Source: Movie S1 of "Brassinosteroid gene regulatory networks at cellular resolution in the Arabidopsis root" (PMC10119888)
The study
The authors use single-cell RNA sequencing, reporter lines and mutants to ask how brassinosteroid hormones act on gene expression in different cell types and developmental stages of the Arabidopsis root, and which transcription factors are involved.

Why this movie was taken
It follows a transcriptional reporter for the gene C/VIF2 (CELL WALL / VACUOLAR INHIBITOR OF FRUCTOSIDASE 2) in living root tips of wild type and of the gtl1 df1 double mutant, which carries mutations in the transcription factor genes GTL1 and DF1. The reporter, pC/VIF2-H2B-Venus, puts a fluorescent histone in nuclei; a colour gradient shows its relative level. Propidium iodide (PI) staining is grey. Time-lapse confocal microscopy; four panels, left to right: wild type reporter alone, wild type reporter with PI, gtl1 df1 reporter alone, gtl1 df1 reporter with PI. The printed clock runs from 0 to 888 min over 75 frames, which works out at about 12 min per frame. Scale bar 50 µm. Growth conditions for the movie are not stated in its caption; the related still images are from 7-day-old roots under control conditions.

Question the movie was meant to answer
Where in the root tip is the C/VIF2 reporter active over time, how strong is it, and does this differ between wild type and gtl1 df1?

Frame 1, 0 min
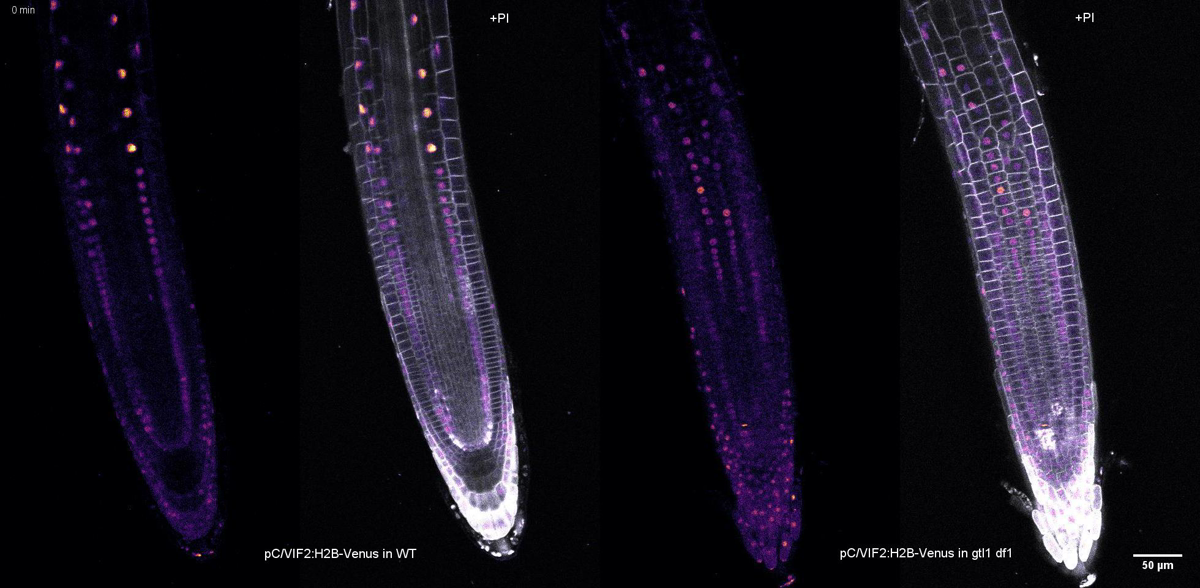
The root tip works as a conveyor: cells divide in the meristem behind the root cap, and their descendants are displaced shootward, pass through a transition zone and elongate. Brassinosteroids help drive this switch, and elongation needs wall remodelling and sugar supply. C/VIF2 is named as an inhibitor of the invertases that split sucrose, so its promoter may mark a metabolic side of that change. Because H2B-Venus is a stable nuclear protein, its level integrates past transcription and can persist after the promoter quiets. The experiment asks whether GTL1 and DF1 are needed to raise this activity as cells mature.

In wild type, the promoter is already graded along development. Small meristematic cells in the files beneath the epidermis, probably cortex, carry weak nuclear Venus, and nuclei become several-fold brighter where PI-outlined cells lengthen, while the central stele stays nearly dark. In gtl1 df1, the reporter is active but the corresponding rise is weaker: a few moderately bright nuclei lie among dim ones near the transition zone, and root cap nuclei are also labelled. This fits reduced activation, but the mutant's optical section grazes the outer tissues farther up, so one frame cannot settle the comparison.

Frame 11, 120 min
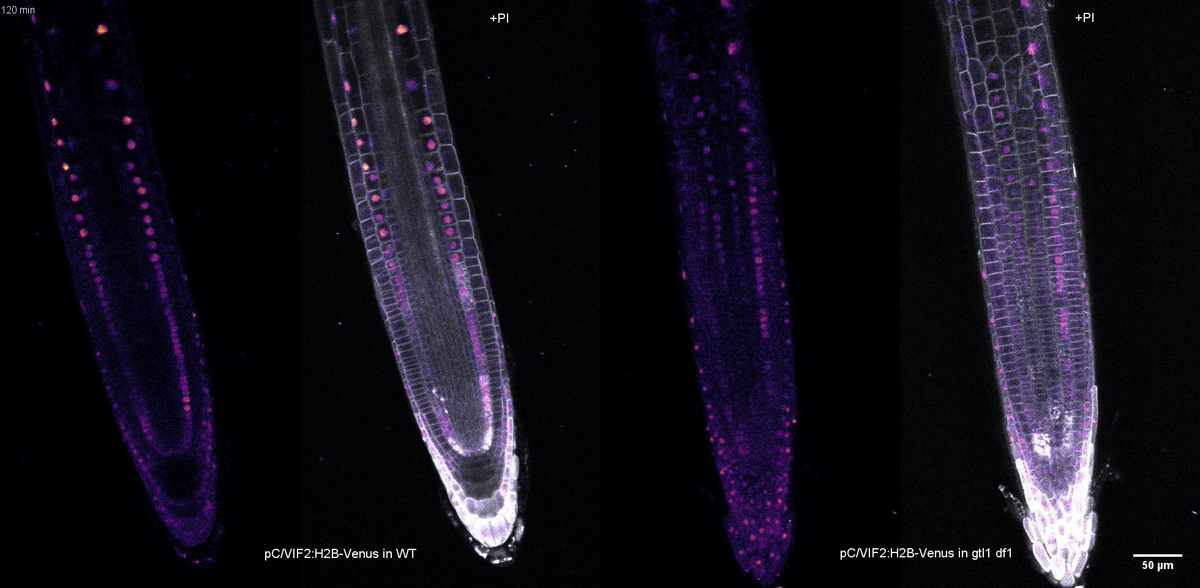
Cells in the wild-type cortex-like files turn the C/VIF2 promoter up as they move through the transition zone. Nuclei that were small, dim and close together behind the bright elongating cells become brighter and more widely spaced on both sides of the stele. Ahead of them, two bright nuclei in one file draw apart from about 37 to 57 µm, so the cells between them are lengthening. The bright zone therefore persists because new cells enter it as older ones are carried shootward; rising Venus implies new synthesis rather than inherited protein alone. Late dimming of one leading nucleus is abrupt and probably reflects movement out of focus.

gtl1 df1 cells are also displaced shootward, so the conveyor still runs, and its meristem is dividing: a condensed plate near the stem-cell niche at 12 min has split into two parallel bars by 24 min, and a second plate appears farther up at 36 min. One tracked nucleus dims within 24 min, then stays moderate as its cell advances, while a flanking file brightens later. The optical section shifts in this root, so neither change proves regulation, but no nuclei reach the strongest wild-type levels, consistent with weaker activation.

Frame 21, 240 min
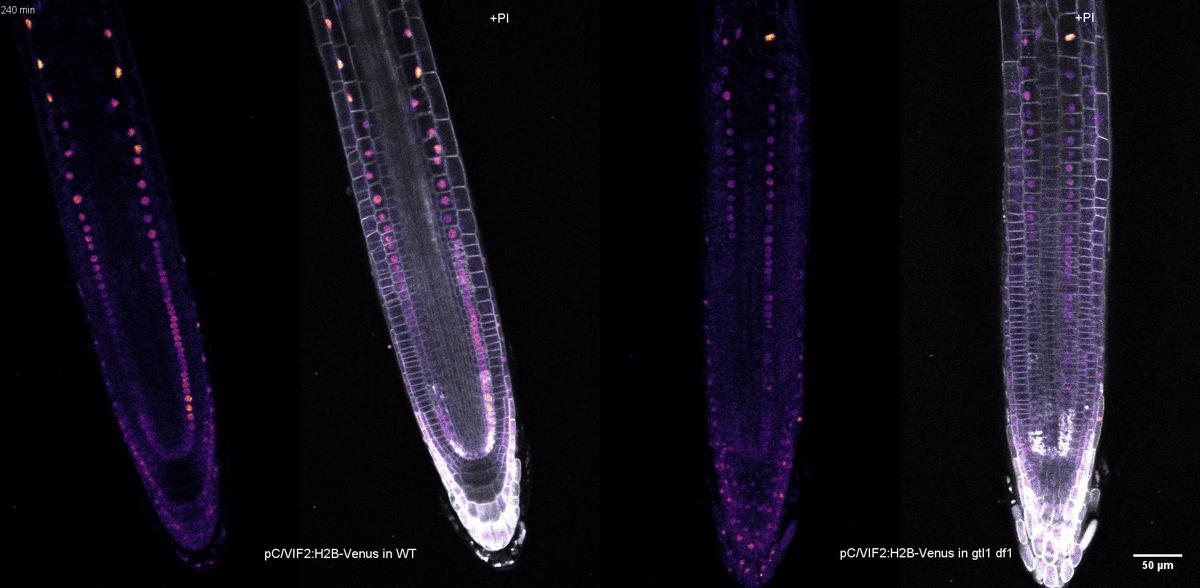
Cells in both genotypes keep raising C/VIF2 promoter activity as they leave the transition zone and elongate. In wild type, leading nuclei on both flanks reach the strongest Venus levels while their spacing widens and fainter nuclei follow behind. The leading nucleus that dimmed at 120 min becomes very bright again as it advances, so its promoter had not shut off; it had left focus.

One gtl1 df1 cell now also reaches a near wild-type maximum, and it separates from the nucleus behind by roughly 40%. Its nucleus stays moderate until 192 min, doubles in total Venus by 204 min, then holds for about half an hour. Twelve minutes is too short for such a gain to be mainly new H2B-Venus, and its cell walls sharpen at the same step, so the nucleus probably came into focus already loaded. High activity is therefore possible without GTL1 and DF1, although the mutant still has fewer such nuclei. The rest of that file brightens together and later dims together, so focus explains this better than regulation. The section is now nearer the midline, making the comparison fairer and placing the signal in cortex-like files.

The wild-type gradient is not monotonic: on one flank, young cells near the stem-cell niche also carry marked Venus, which strengthens modestly. Its one-sidedness may reflect section tilt.

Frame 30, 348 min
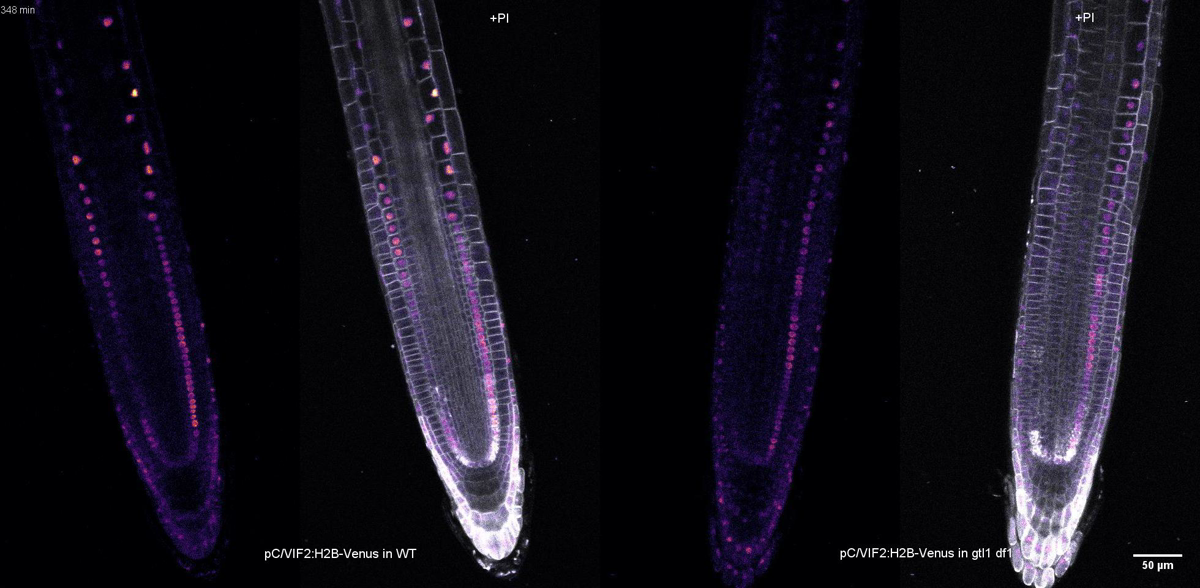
Wild-type cells keep high C/VIF2 promoter activity as they leave the meristem. On one flank, a nucleus stays bright and strengthens only slightly while moving about 40 µm shootward; on the other, a cell further along travels about 60 µm, gradually speeding up, and its nucleus rises by nearly half to near-maximal Venus. Older nuclei ahead on the first flank look faint, but loss of focus could explain this as well as promoter shut-off and decay of stable H2B. At the other end of the conveyor, young reporter cells beside the niche divide: one nucleus condenses into a bright transverse plate at 252 min and is two bars at 264 min, and further condensed figures follow at 324–336 min. This transient brightness reports packed chromatin, not transcription.

The gtl1 df1 root leans and its section shifts, so the files seen earlier fade while one nearer the surface, probably cortex, becomes visible. That file is labelled from beside the stem-cell niche into elongating cells, so early activity does not require GTL1 and DF1, and section tilt becomes a likelier cause of wild type's one-sidedness. One leading mutant nucleus brightens steadily between 264 and 336 min and becomes very bright before leaving view, but those following stay moderate or dim together, probably through focus. The mutant thus still appears to have a weaker late rise, not an absent one.

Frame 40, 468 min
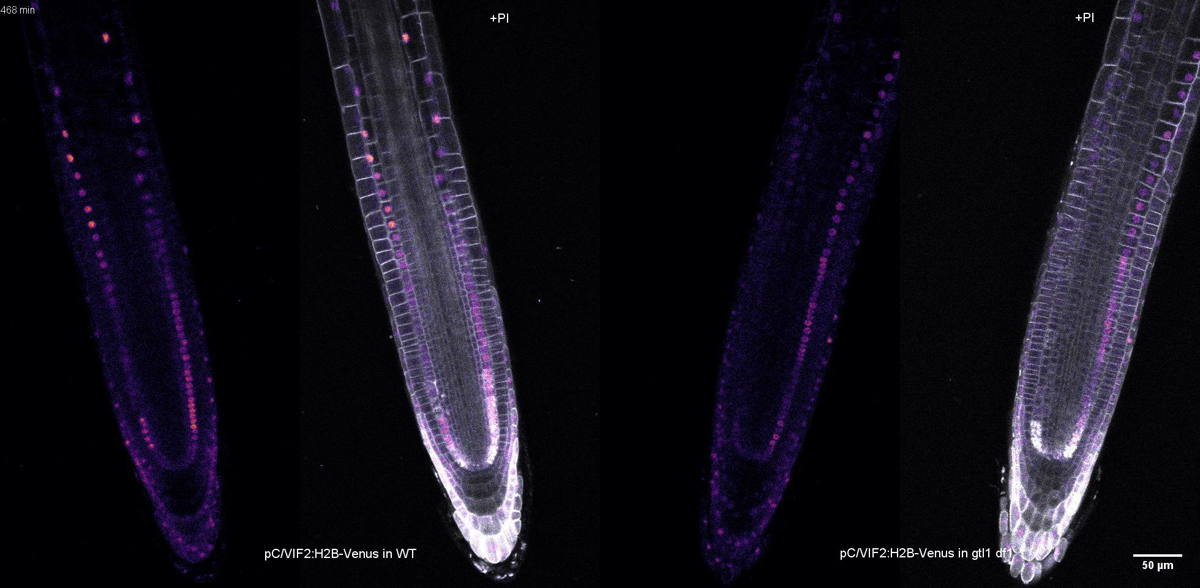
Meristem cells in the gtl1 df1 reporter file are dividing, which replenishes the cells later displaced shootward. Two at different levels compact their H2B-Venus into a bright transverse plate, at 384 and 432 min, and within 12 min each plate has become two parallel bars lined up along the file. These are metaphase and anaphase, and each division adds a cell along the root axis. The brightness reports chromatin condensation, not a burst of C/VIF2 transcription.

In wild type, seven successive nuclei on one flank spread about 45% further apart. The leading nucleus advances about 70 µm and the rearmost about 30 µm, so these cells are elongating. The rearmost strengthens modestly in Venus, while the leader dims only in the last half hour, through promoter decline or loss of focus. Young nuclei beside the niche on this flank also brighten slightly, further weakening a case for truly one-sided expression.

Mutant elongating cells remain labelled but only moderately, consistent with a weaker late rise, though that root keeps tilting.

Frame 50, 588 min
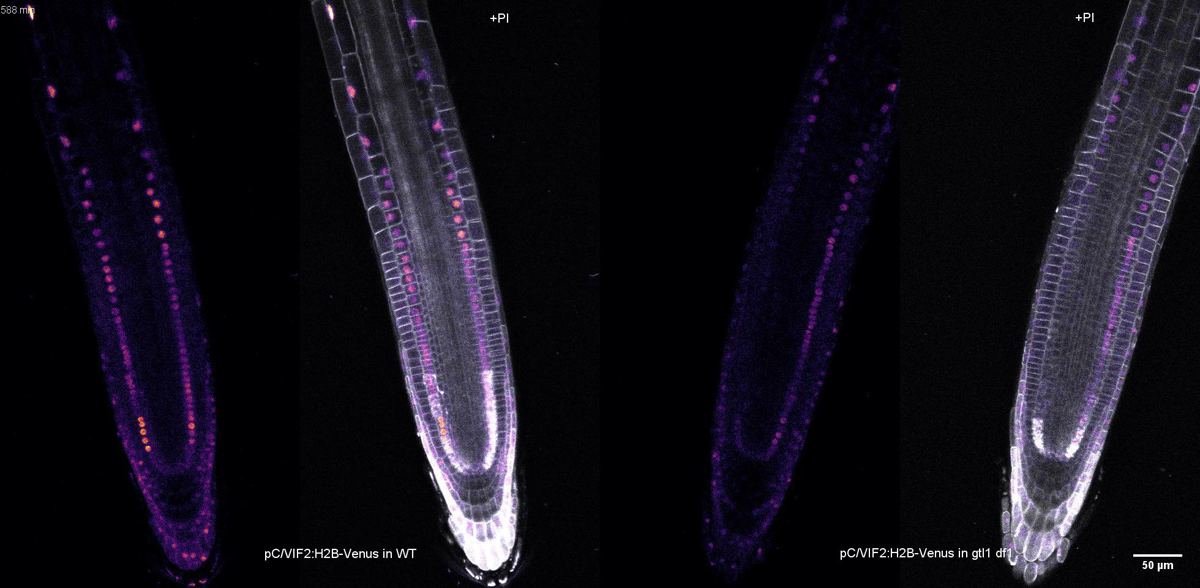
Wild-type cells are using the C/VIF2 promoter on both flanks, with strong activity next to the stem-cell niche and again at the onset of elongation. One flank's young nuclei dim until about 528 min while four or five opposite them brighten by about 40%. Both files then come into view as continuous rows, so section shift explains much of this exchange, and the earlier one-sidedness was largely optical. Transition-zone nuclei on one flank also brighten between 552 and 588 min, though the whole file strengthens with them, so refocusing contributes.

Elongation continues, but the leading cells on the other flank change identity. Bright nuclei there at 468 min fade by about 540 min, while dim ones in an overlapping file about 10 µm away become strong, so the section has slid from one file to the next. The two leaders of the new file separate from about 57 to 82 µm between 492 and 588 min.

In gtl1 df1, meristem divisions continue: plates at 480 and 576 min each become two bars within 12 min. A second file of elongating cells comes into view opposite the first. Nuclei in both files stay moderate, which strengthens the case for a weaker late rise. The mutant's young nuclei beside the niche also look dimmer than wild type's, but focus could contribute.

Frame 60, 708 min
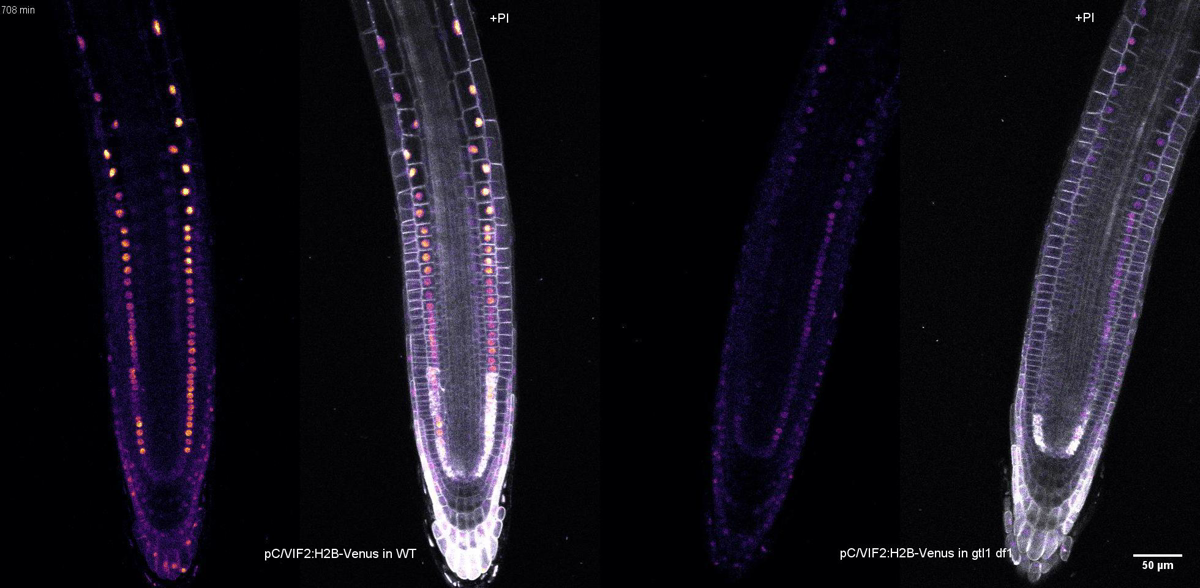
Wild-type cells on both flanks now carry near-maximal Venus as they enter elongation, the strongest contrast with gtl1 df1 so far. On one flank, two nuclei that were fairly weak at 588 min become very bright while their spacing widens by about half, so lengthening cells can still gain reporter. On the other, two adjacent leading nuclei brighten as they advance, but the one behind stays moderate. Much of the rise comes between 624 and 672 min and includes younger nuclei, and even the diffuse signal of the root increases, so better focus probably adds to new H2B-Venus synthesis. A meristem cell divides at 648 min, its plate parting into two bars by 660 min. The wild-type root also straightens toward its tip, probably through unequal elongation of its flanks, which would shift the optical section.

In gtl1 df1, cells keep moving shootward, but their nuclei stay moderate and dim somewhat. Root cap nuclei and diffuse tissue signal fade too, so focus or bleaching exaggerates the difference. Measured against each root's own young nuclei, bright elongating nuclei are about 1.6 times stronger in wild type on the display scale and only about equal in the mutant. The weaker late rise therefore remains the best reading, consistent with GTL1 and DF1 boosting the promoter, directly or indirectly.

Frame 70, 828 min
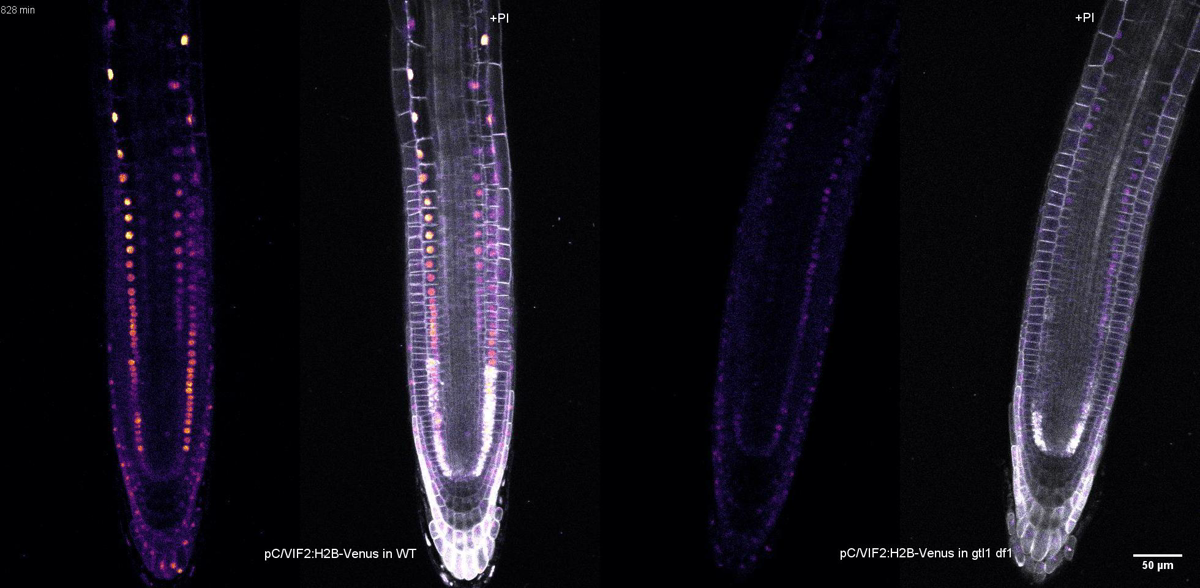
Wild-type cells on one flank turn C/VIF2 promoter activity up in sequence as they enter rapid elongation. Two already bright neighbours move about 80 and 60 µm shootward, and their spacing more than doubles to about 45 µm. The nucleus behind them, moderate at 708 min, rises to strong Venus, mostly after 768 min, and several younger followers strengthen too. The youngest nuclei beside the niche change much less, so this rise is more convincingly developmental than the earlier whole-file brightening. One of them condenses into a plate at 804 min and divides, so this niche is still feeding the file.

The opposite flank dims through its transition zone while a weaker file nearer the stele appears, so the section is probably sliding between files as the root straightens. A leading nucleus there stays very bright over about 85 µm, arguing against general promoter shut-off. A moderate nucleus that sat among that flank's bright ones at 708 min lines up with the inner file, so it was probably not a lagging cell.

In gtl1 df1, cells still advance, but no elongating nucleus becomes bright. Further fading, including in the root cap, leaves focus or bleaching as contributors.

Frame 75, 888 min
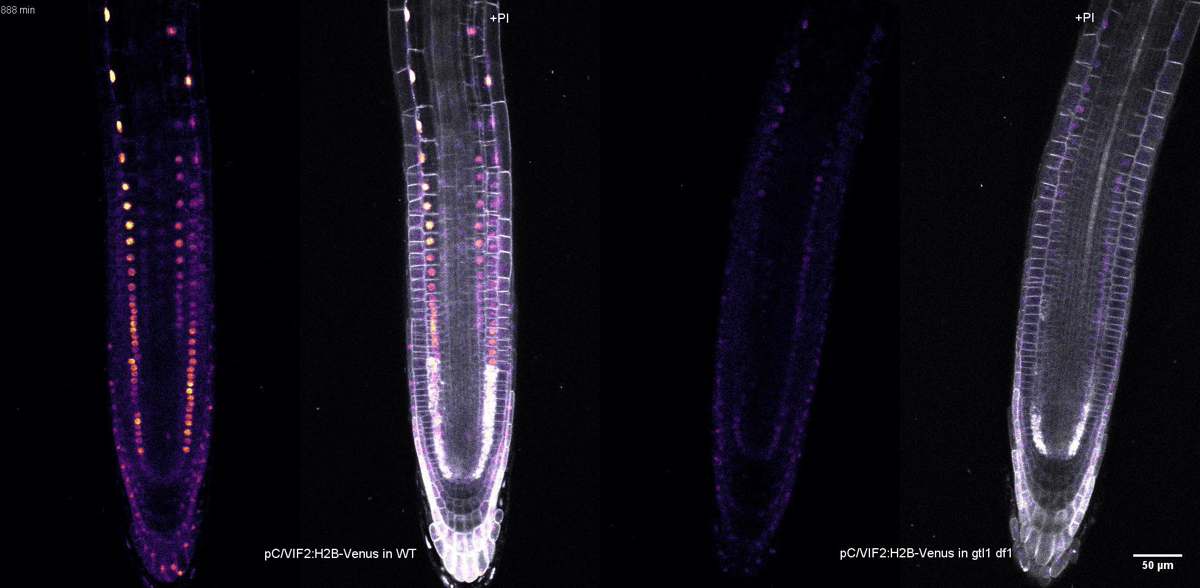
Wild-type cells keep C/VIF2 reporter levels high through rapid elongation. On one flank, three leading nuclei travel about 60, 40 and 30 µm shootward, and their gaps widen from roughly 44 to 64 µm and 39 to 52 µm. The fastest displacement belongs to the oldest cells because each is pushed by the growth of all those behind it. Their nuclei stay near maximal Venus, probably through continued synthesis plus stable H2B. On the other flank, a moderate nucleus becomes strong over about 40 µm, while the inner file's leading nucleus stays moderate.

In gtl1 df1, one file fades along most of its length within 12 to 24 min, too abruptly and broadly for promoter shut-off, so the section has probably shifted. The opposite file stays visible as it advances, yet remains weak.

Overall, wild type repeatedly raises the reporter at elongation; the mutant usually does so less, with early exceptions. GTL1 and DF1 therefore probably strengthen this activation, though one root per genotype and changing focus limit how precisely the difference can be measured.

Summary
The root tip renews itself as meristem cells divide and their descendants move shootward, then elongate. In wild type, C/VIF2 promoter activity follows this path: at 0 min cortex-like cells carry weak nuclear Venus in the meristem and strong Venus where they lengthen. New cells keep entering the bright zone (120–348 min). By 708 min both flanks reach near-maximal levels at elongation onset, and from 768 to 888 min successive cells brighten or stay bright as their spacing widens. Sustained brightness probably combines new synthesis with stable H2B.

Both meristems keep dividing: condensed plates part into paired bars within 12 min, for example at 252, 648 and 804 min in wild type and at 12, 384, 432, 480 and 576 min in gtl1 df1. One elongating mutant nucleus is close to the wild-type maximum at 204–228 min, appearing abruptly, and another brightens steadily to a high level by 336 min, but later ones are moderate to weak. Because both roots bend and the section slides between files, many whole-file changes are probably optical.

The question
The movie answers partly. Wild-type activity lies mainly in cortex-like files on both sides of a nearly dark stele, strongest at elongation onset and also strong beside the stem-cell niche. Root cap nuclei are labelled too, more strongly in the mutant at 0 min. The gtl1 df1 reporter occupies similar places but usually rises less as cells elongate. The late contrast looks largest (708–888 min) but is inflated: the whole wild-type root gains signal, while the mutant's root cap loses about half of its own by the end. Compared with each root's own young nuclei, the elongation rise at 708 min is about 1.6-fold in wild type and near zero in the mutant. The bright mutant nuclei before 348 min show that GTL1 and DF1 are not strictly required. They probably strengthen activation, perhaps indirectly, since in root hairs they directly repress a target, RSL4 (PMC5818008). One root per genotype, shifting focus, display saturation and these opposite drifts prevent measurement of the difference, and cell type rests on position alone.

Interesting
First, wild-type cells beside the niche carry strong Venus well before elongation (240, 468, 888 min), sometimes with dimmer cells between. This could mean two separately controlled phases. I am confident of the early signal, less so of the dip. Z-stacks with a cortex marker and a short-lived reporter would test it.

Second, young cells flanking the niche carry intense signal in the PI overlay in both genotypes. In wild type this domain lengthens from about 40–50 µm to more than 100 µm on both flanks between 0 and 888 min, with a sharp upper edge. It could be PI entering cells, autofluorescence or a transgene marker. The pattern is clear, its cause unknown; cells inside it keep Venus nuclei and divide at 252 and 648 min, which argues against widespread death. Imaging unstained and reporter-free roots, with spectral separation, would distinguish these.

Third, one gtl1 df1 nucleus nears the wild-type maximum while its neighbours stay moderate. Other factors, perhaps related trihelix proteins, may sometimes suffice; confidence is low. Tracking many mutant roots in 3D and testing higher-order mutants would help.

